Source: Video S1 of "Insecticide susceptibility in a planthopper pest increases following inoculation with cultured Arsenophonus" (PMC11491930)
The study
The authors grow Ca. Arsenophonus nilaparvatae, a bacterial symbiont of the brown planthopper Nilaparvata lugens (a rice pest), in cell-free culture, make it express GFP from plasmid pOM1-gfp, put it back into insects, and test where it goes, whether it is inherited and what it does to the host.

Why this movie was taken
It is cited where the authors follow infection of N. lugens after the cultured GFP strain is microinjected (50 nl of bacterial suspension into the ventral abdomen of nymphs). Green reports GFP-expressing bacteria; no other marker is described. GFP in insects was viewed with an Olympus SZX16 fluorescence stereoscope. Single panel showing one insect; magnification differs between the first and last frames, so apparent size is not comparable throughout. The file has no descriptive caption: the species is taken from the text, and the day after injection, the frame interval and whether this is real time or time-lapse are not stated. No clock or scale bar is visible in the first and last frames.

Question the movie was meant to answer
After injection, is bacterial GFP signal visible in the insect, and if so where, how extensive is it, and does it change during the film?

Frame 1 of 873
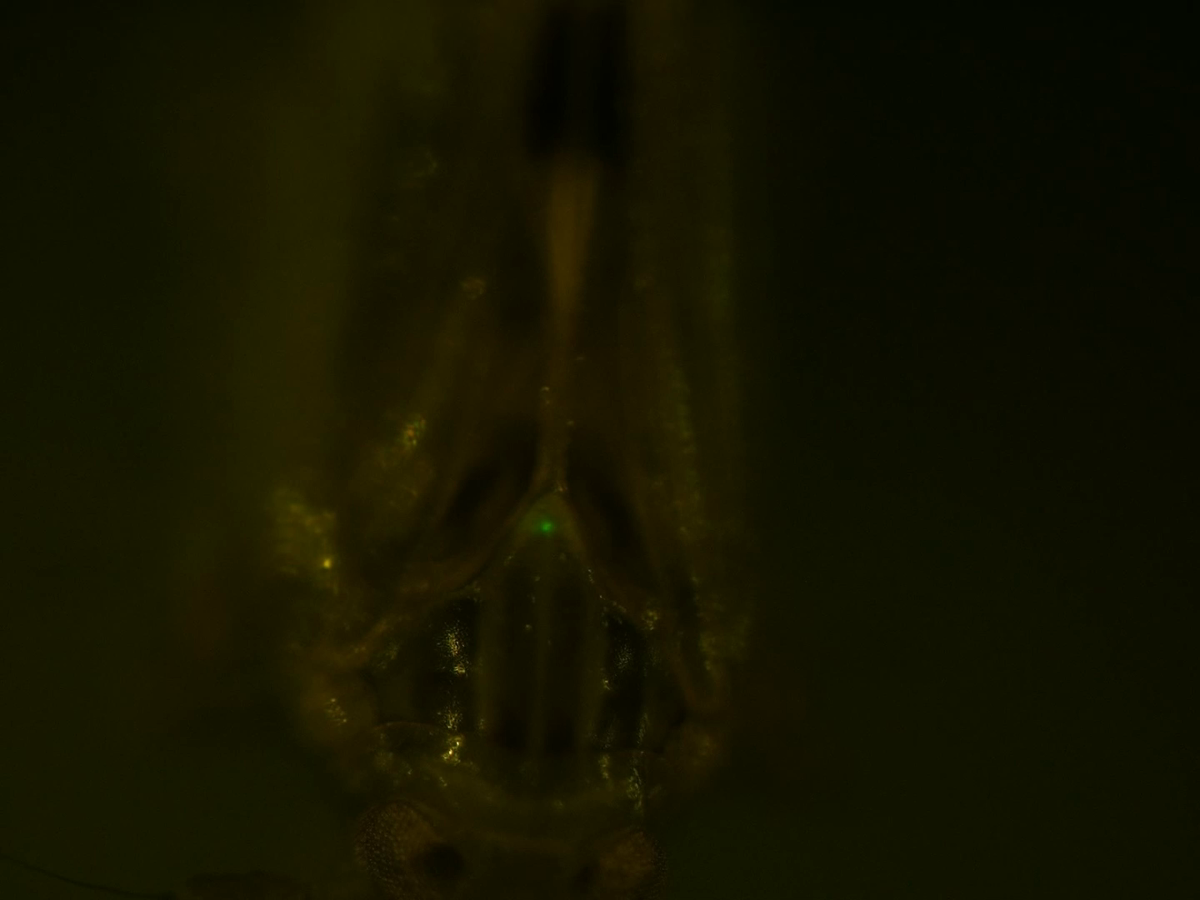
This is a planthopper seen from above, with the compound eyes and head at one end, then the ridged thoracic shield tapering to the scutellum, and long wings folded back over the abdomen. Those full wings mark it as an adult. If it was injected as a nymph like the others, it has since moulted, and any labelled bacteria here have lasted through that change.

Insects have an open circulation: the dorsal vessel and accessory pumps move hemolymph around the organs and through the wing veins. Bacteria injected into the abdomen therefore enter a fluid that can carry them to the thorax, head and fat body. Arsenophonus can live inside insect cells, so it could also settle in tissues. The experiment asks whether the cultured strain persists and spreads; GFP reports bacteria still making the protein.

For now, the only distinct GFP-like signal is one small spot at the tip of the scutellum. The eyes and most of the body give only dull background, and the yellowish glints are more likely cuticle. The spot could be a cluster of bacteria in the hemolymph space beneath; in many insects a wing-circulation pump lies there. Pigmented cuticle and folded wings may hide deeper infection, so one spot does not mean a local infection.

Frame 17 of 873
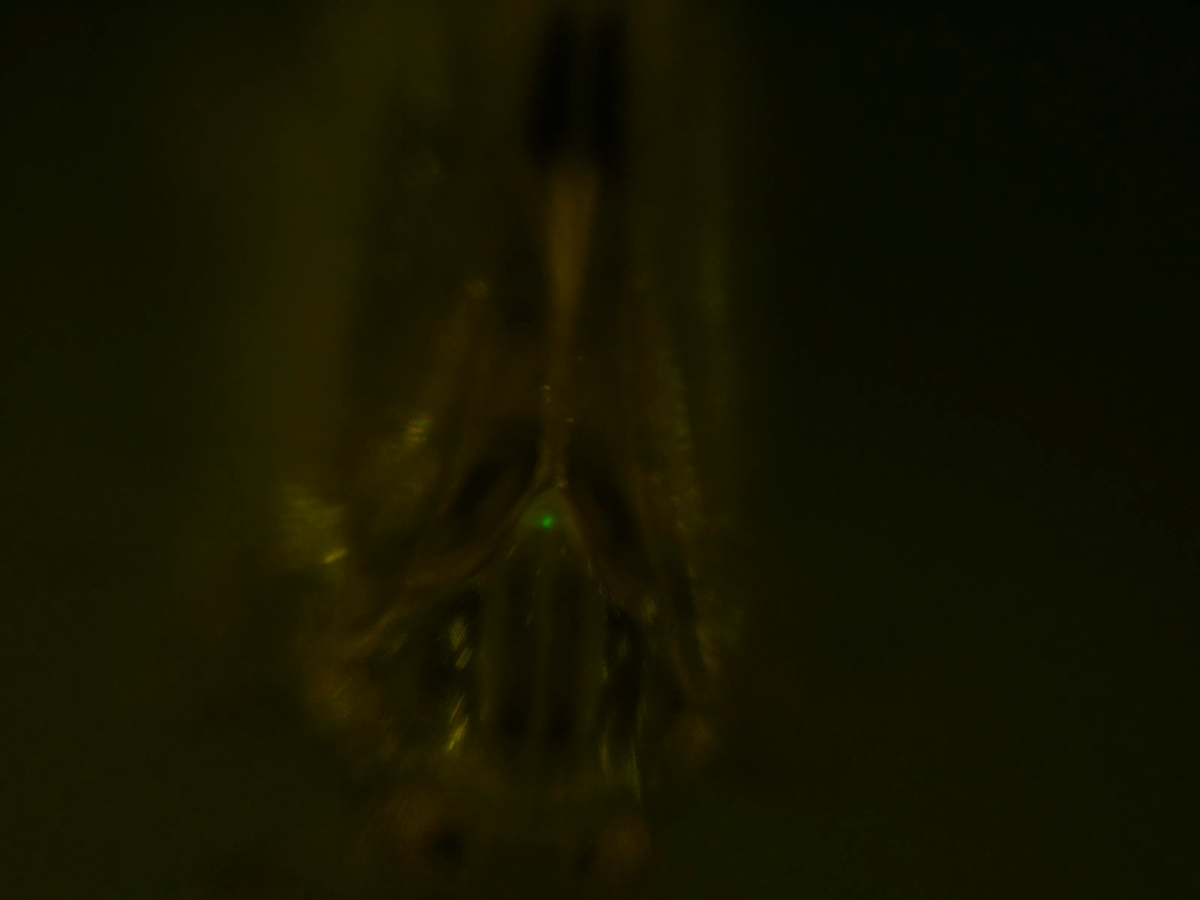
The labelled bacteria show no visible spread in this interval: the GFP-like signal stays a single small spot at the scutellum tip, with no lasting gain in brightness and no second focus in the thorax or head. The late streaking of the cuticle glints fans out from the middle of the view, which fits a zoom change rather than the insect moving.

The spot has no net displacement against the surrounding cuticle, so its source is not being swept along by hemolymph. The bacteria may be packed inside cells, stuck to tissue or held in a pocket with little flow. A weak shoulder of GFP-like light extends from the spot toward one side of the scutellar tip, as expected if light from a source beneath scatters unevenly, or if a few bacteria lie beside the main cluster. The rest of the pale tip emits like other pale cuticle, so it need not be infected. With the frame interval unknown, the lack of change cannot rule out slow growth, which would need hours or days to show.

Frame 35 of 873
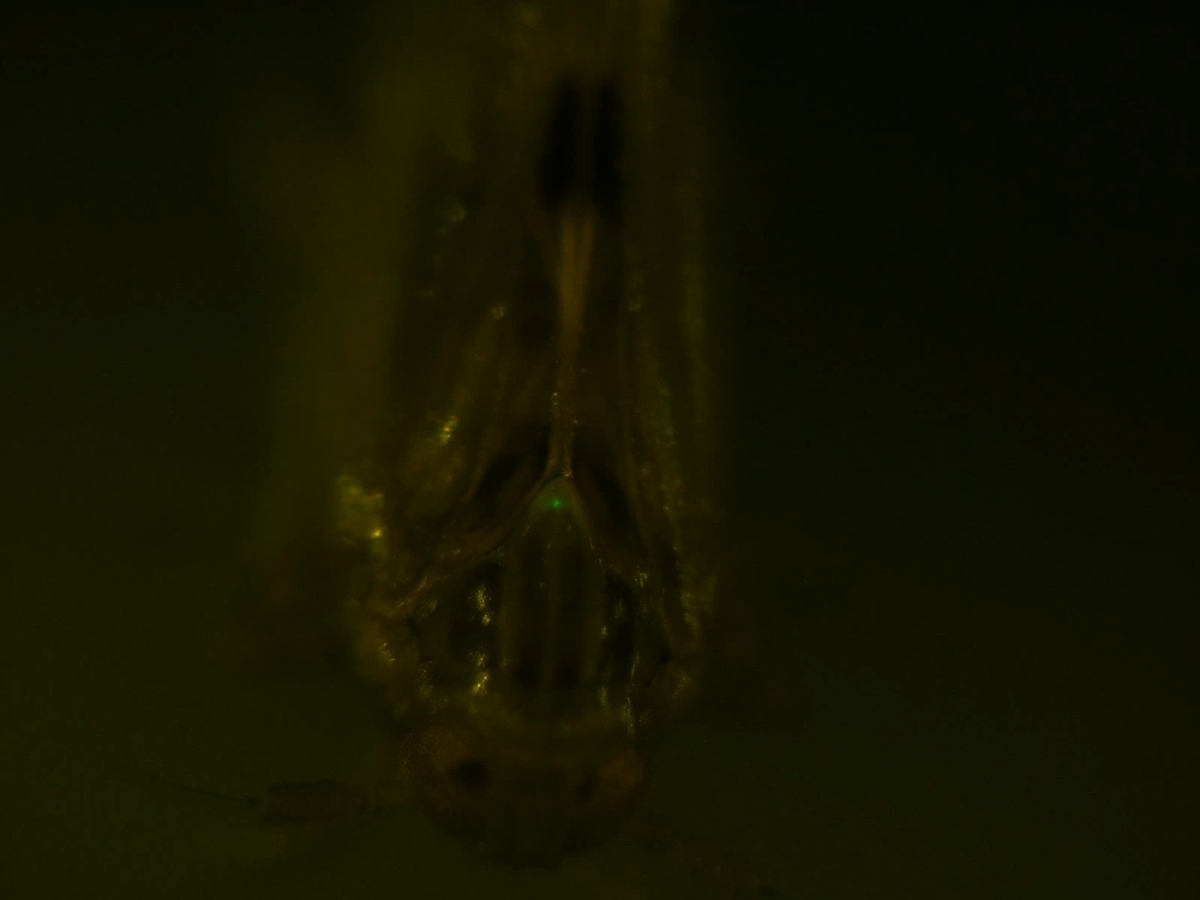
The labelled bacteria still give one detectable focus, at the scutellum tip. The lower magnification now brings the whole head into view with both antennae, one clear down to its stout base and fine bristle and the other fainter, and none shows a distinct GFP-like signal. The spot looks slightly smaller and dimmer, but so does the whole insect as the view widens, so this is not evidence of bacterial loss.

In insects, the dorsal vessel empties hemolymph into the head, and small pumps usually push it on into the antennae. If very brightly labelled bacteria were circulating in large numbers, these parts might be expected to glow. Their darkness argues only against a dense, bright free-floating population; sparse or weakly expressing cells would be missed at this magnification and through pigmented cuticle. The spot shows no net shift relative to the scutellar margins, so there is no sign that bacteria are being carried away or spreading.

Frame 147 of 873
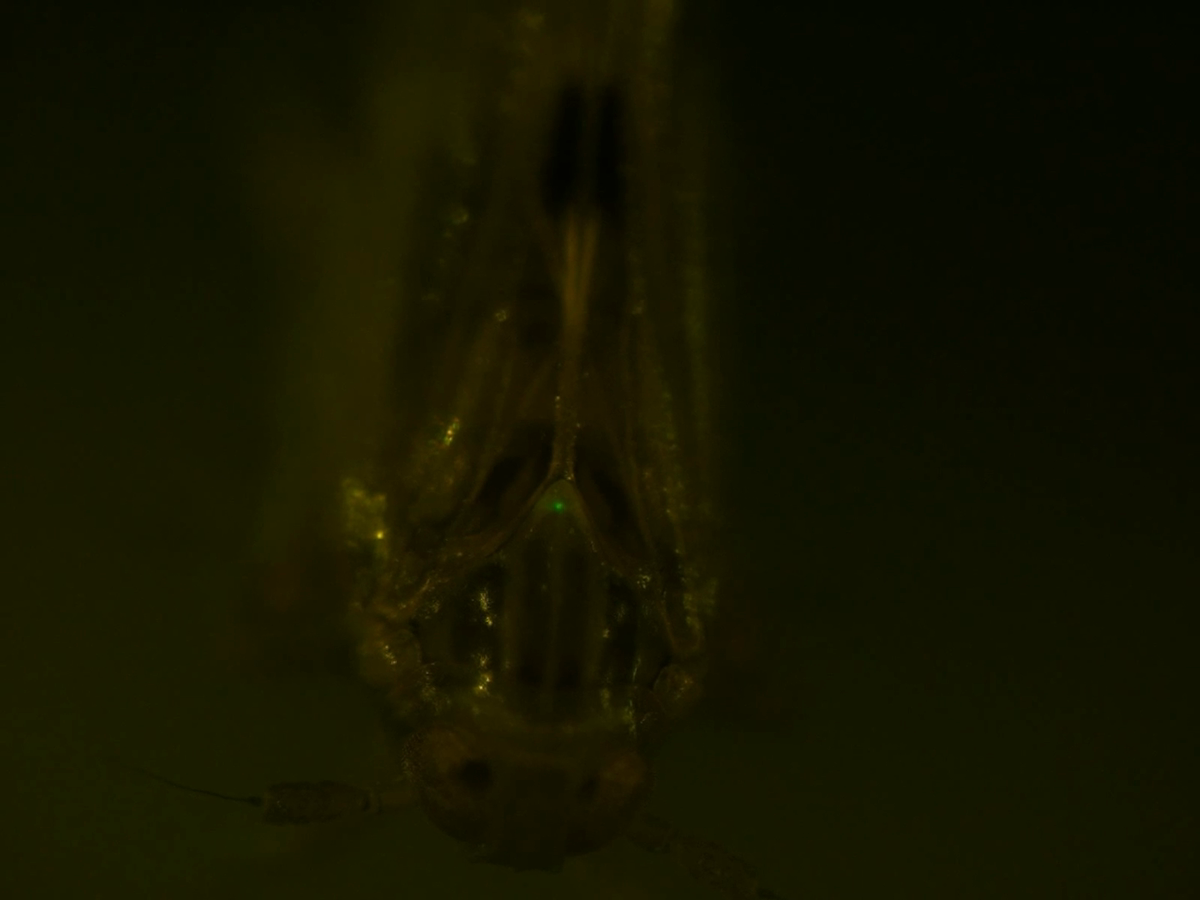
The insect has a beating or pumping tissue beneath the scutellum, and the labelled bacteria appear to ride on it. With magnification now steady, the GFP-like spot shifts back and forth along the body axis about every 12 frames, roughly nine times in this interval, by about a tenth of its own width. It brightens slightly each time it moves toward the head. Fixed points on the wings and thorax do not share this rhythm, so it is not shaking of the insect or the microscope.

A source built into the cuticle, or a glint on it, could not move against that cuticle. The signal therefore probably comes from inside, from bacteria attached to or packed within a moving tissue, or held in a pocket squeezed by one. The dorsal vessel and a wing-circulation pump are the obvious candidates. In grasshoppers, thoracic wing hearts draw hemolymph back from the wings through scutellar branches (PMC10036482), but which organ moves here is not shown.

The antennae hold their pose and the wings stay folded, so the insect is quiet, perhaps anaesthetised, but alive. Apart from the beat, the focus shows no spread, growth or loss, and no signal appears in the head or antennae.

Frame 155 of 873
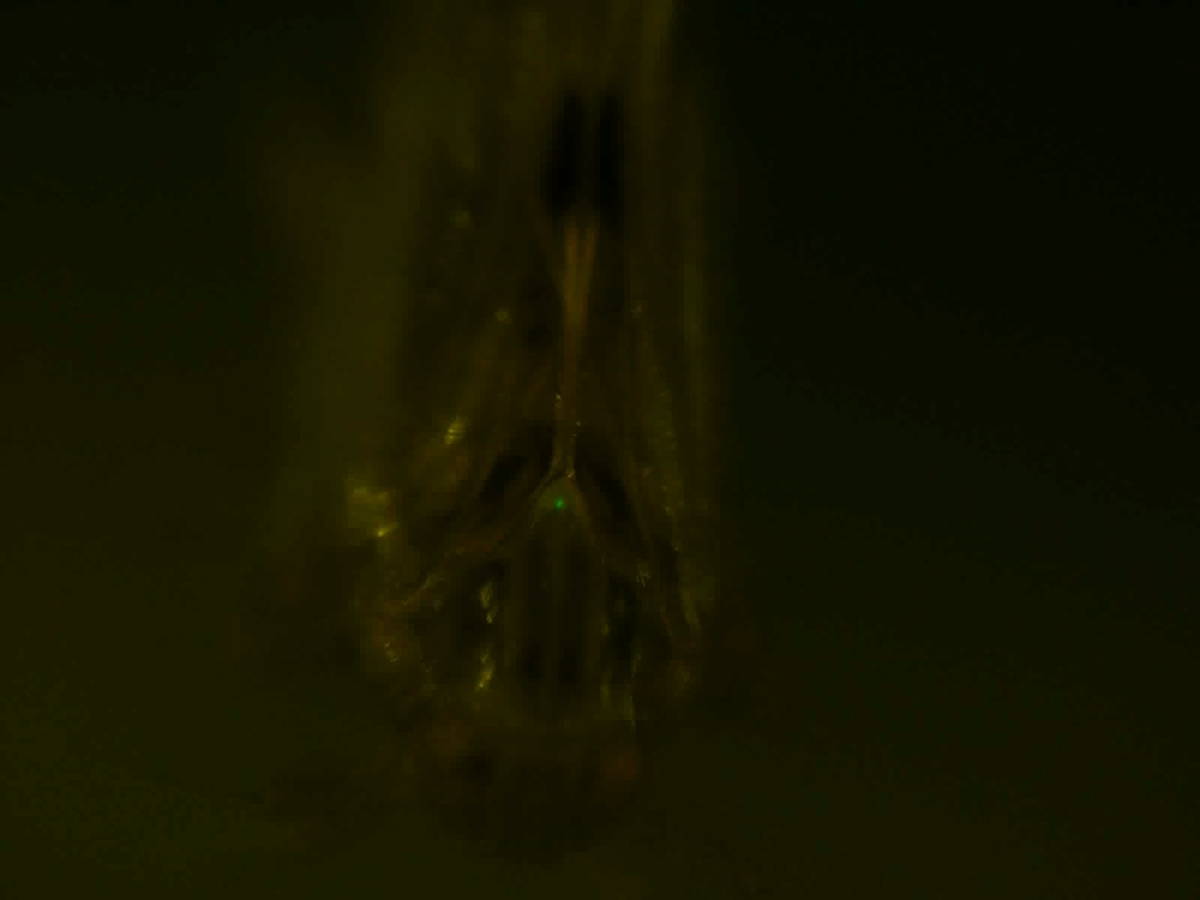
The labelled bacteria show no visible change here: the GFP-like signal remains one compact focus at the scutellum tip, with no second focus in the thorax or wing bases. The head and antennae fade into blur late in the interval, and the cuticle glints streak along lines radiating from mid-view. This again fits a magnification change, so it is not evidence that the planthopper moved its head or antennae.

The spot stays crisp largely because it lies near the centre of that change, so its sharpness does not reveal how deep the bacteria lie or whether they are inside cells. The blurred head also cannot be scored for infection at this moment. The interval is too short and too disturbed to follow the beat seen just before, so it adds no test of which tissue or hemolymph space carries the bacteria.

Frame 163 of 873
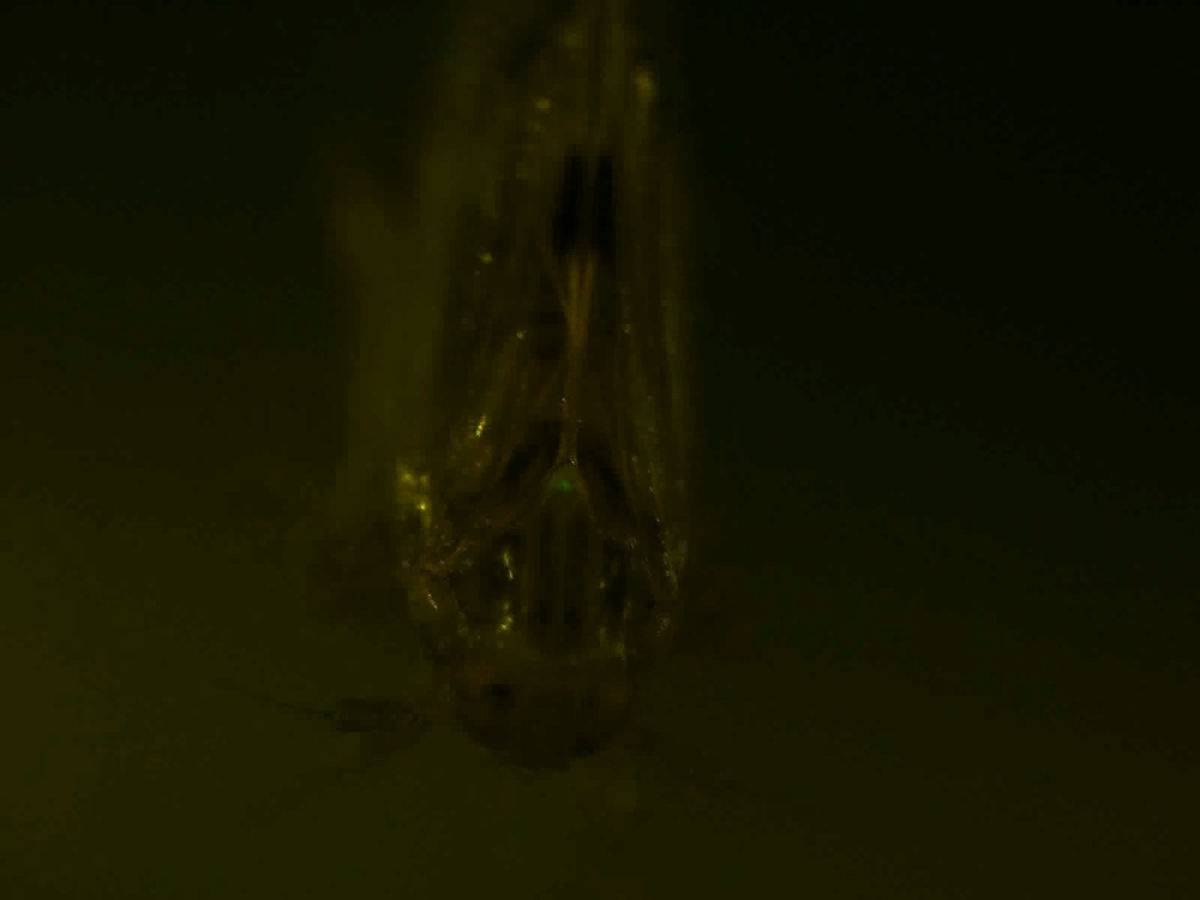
The labelled bacteria still show no sign of spreading: their GFP-like signal remains at the scutellum tip, with no second focus in the thorax, in the head and antenna that have come back into view, or along the exposed forewings. The spot briefly fades and then partly recovers while the magnification drops, too fast and too reversibly to be read as bacteria dying or moving away.

The wings add a useful comparison. In insects with a scutellar pump, that organ draws hemolymph back from the wings into the body, so bacteria reaching it by that route would pass through the wing veins. The veins joining behind the scutellum look dull brownish, without a GFP-like trail, even though wing membrane should hide less light than thick thoracic cuticle. That gives no support to a dense stream of bacteria arriving from the wings, and a local deposit remains more likely, though sparse cells could go undetected.

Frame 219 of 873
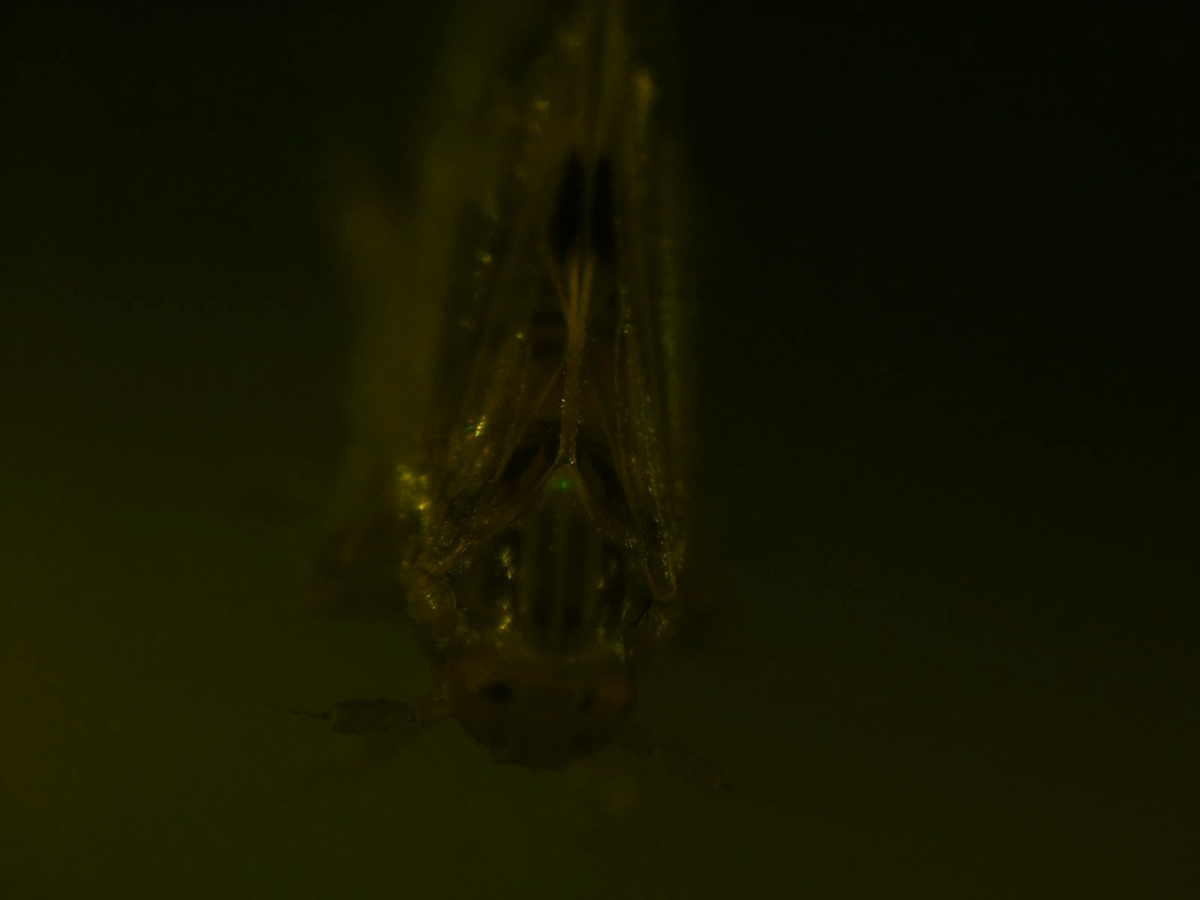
The tissue carrying the labelled bacteria keeps beating: the GFP-like spot shifts along the body axis and back about every 11 to 12 frames, by about a tenth of its width, and brightens each time it moves toward the head. Wing and thorax glints hold still, so the movement is inside the insect. That makes a fluorescent patch of cuticle or a surface glint an unlikely source, although a naturally fluorescent internal tissue remains possible in one insect without an uninjected control.

The bacteria show no growth or spread. The signal stays as one focus at the scutellum tip, and both antennae remain dark. The spot tightens and gains some brightness as the scutellar margins, wing veins and head sharpen, so this slower gain is refocusing rather than bacteria gathering. A compact deposit that can still be seen to move probably lies shallow, in tissue or a hemolymph space not far beneath the cuticle.

The injected abdomen remains the main blind spot. It lies beneath the folded forewings, whose paired dark patches are probably melanin-rich wing markings, and its fat body or ovaries could carry bacteria unseen from above.

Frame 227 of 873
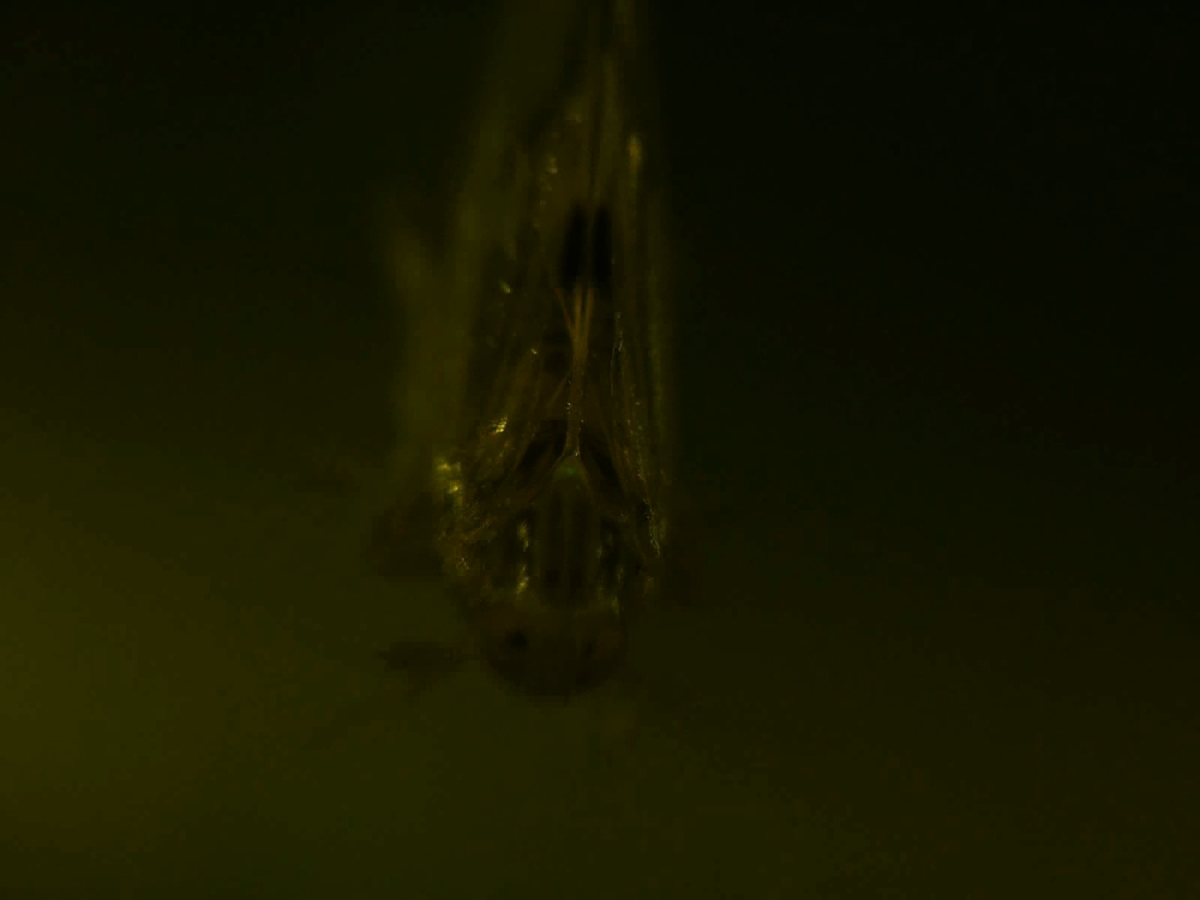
The labelled bacteria show no visible spread or loss in this interval: the GFP-like signal stays at the scutellum tip, with no second focus. It softens from a point into a faint patch as magnification drops and the antennae and head blur, so the dimming cannot be read as bacteria dying, dispersing or losing GFP.

Part of the abdominal back is not hidden. Faint crosswise bands show through the forewings just behind the scutellum, probably its pigmented plates seen through clear wing membrane. No GFP-like glow accompanies them, which argues against a dense, bright infection just beneath that part of the back. It says little about the ventral injection site, the deeper fat body or the ovaries, where pigment and overlying tissue could still hide bacteria and where infection would matter most for inheritance.

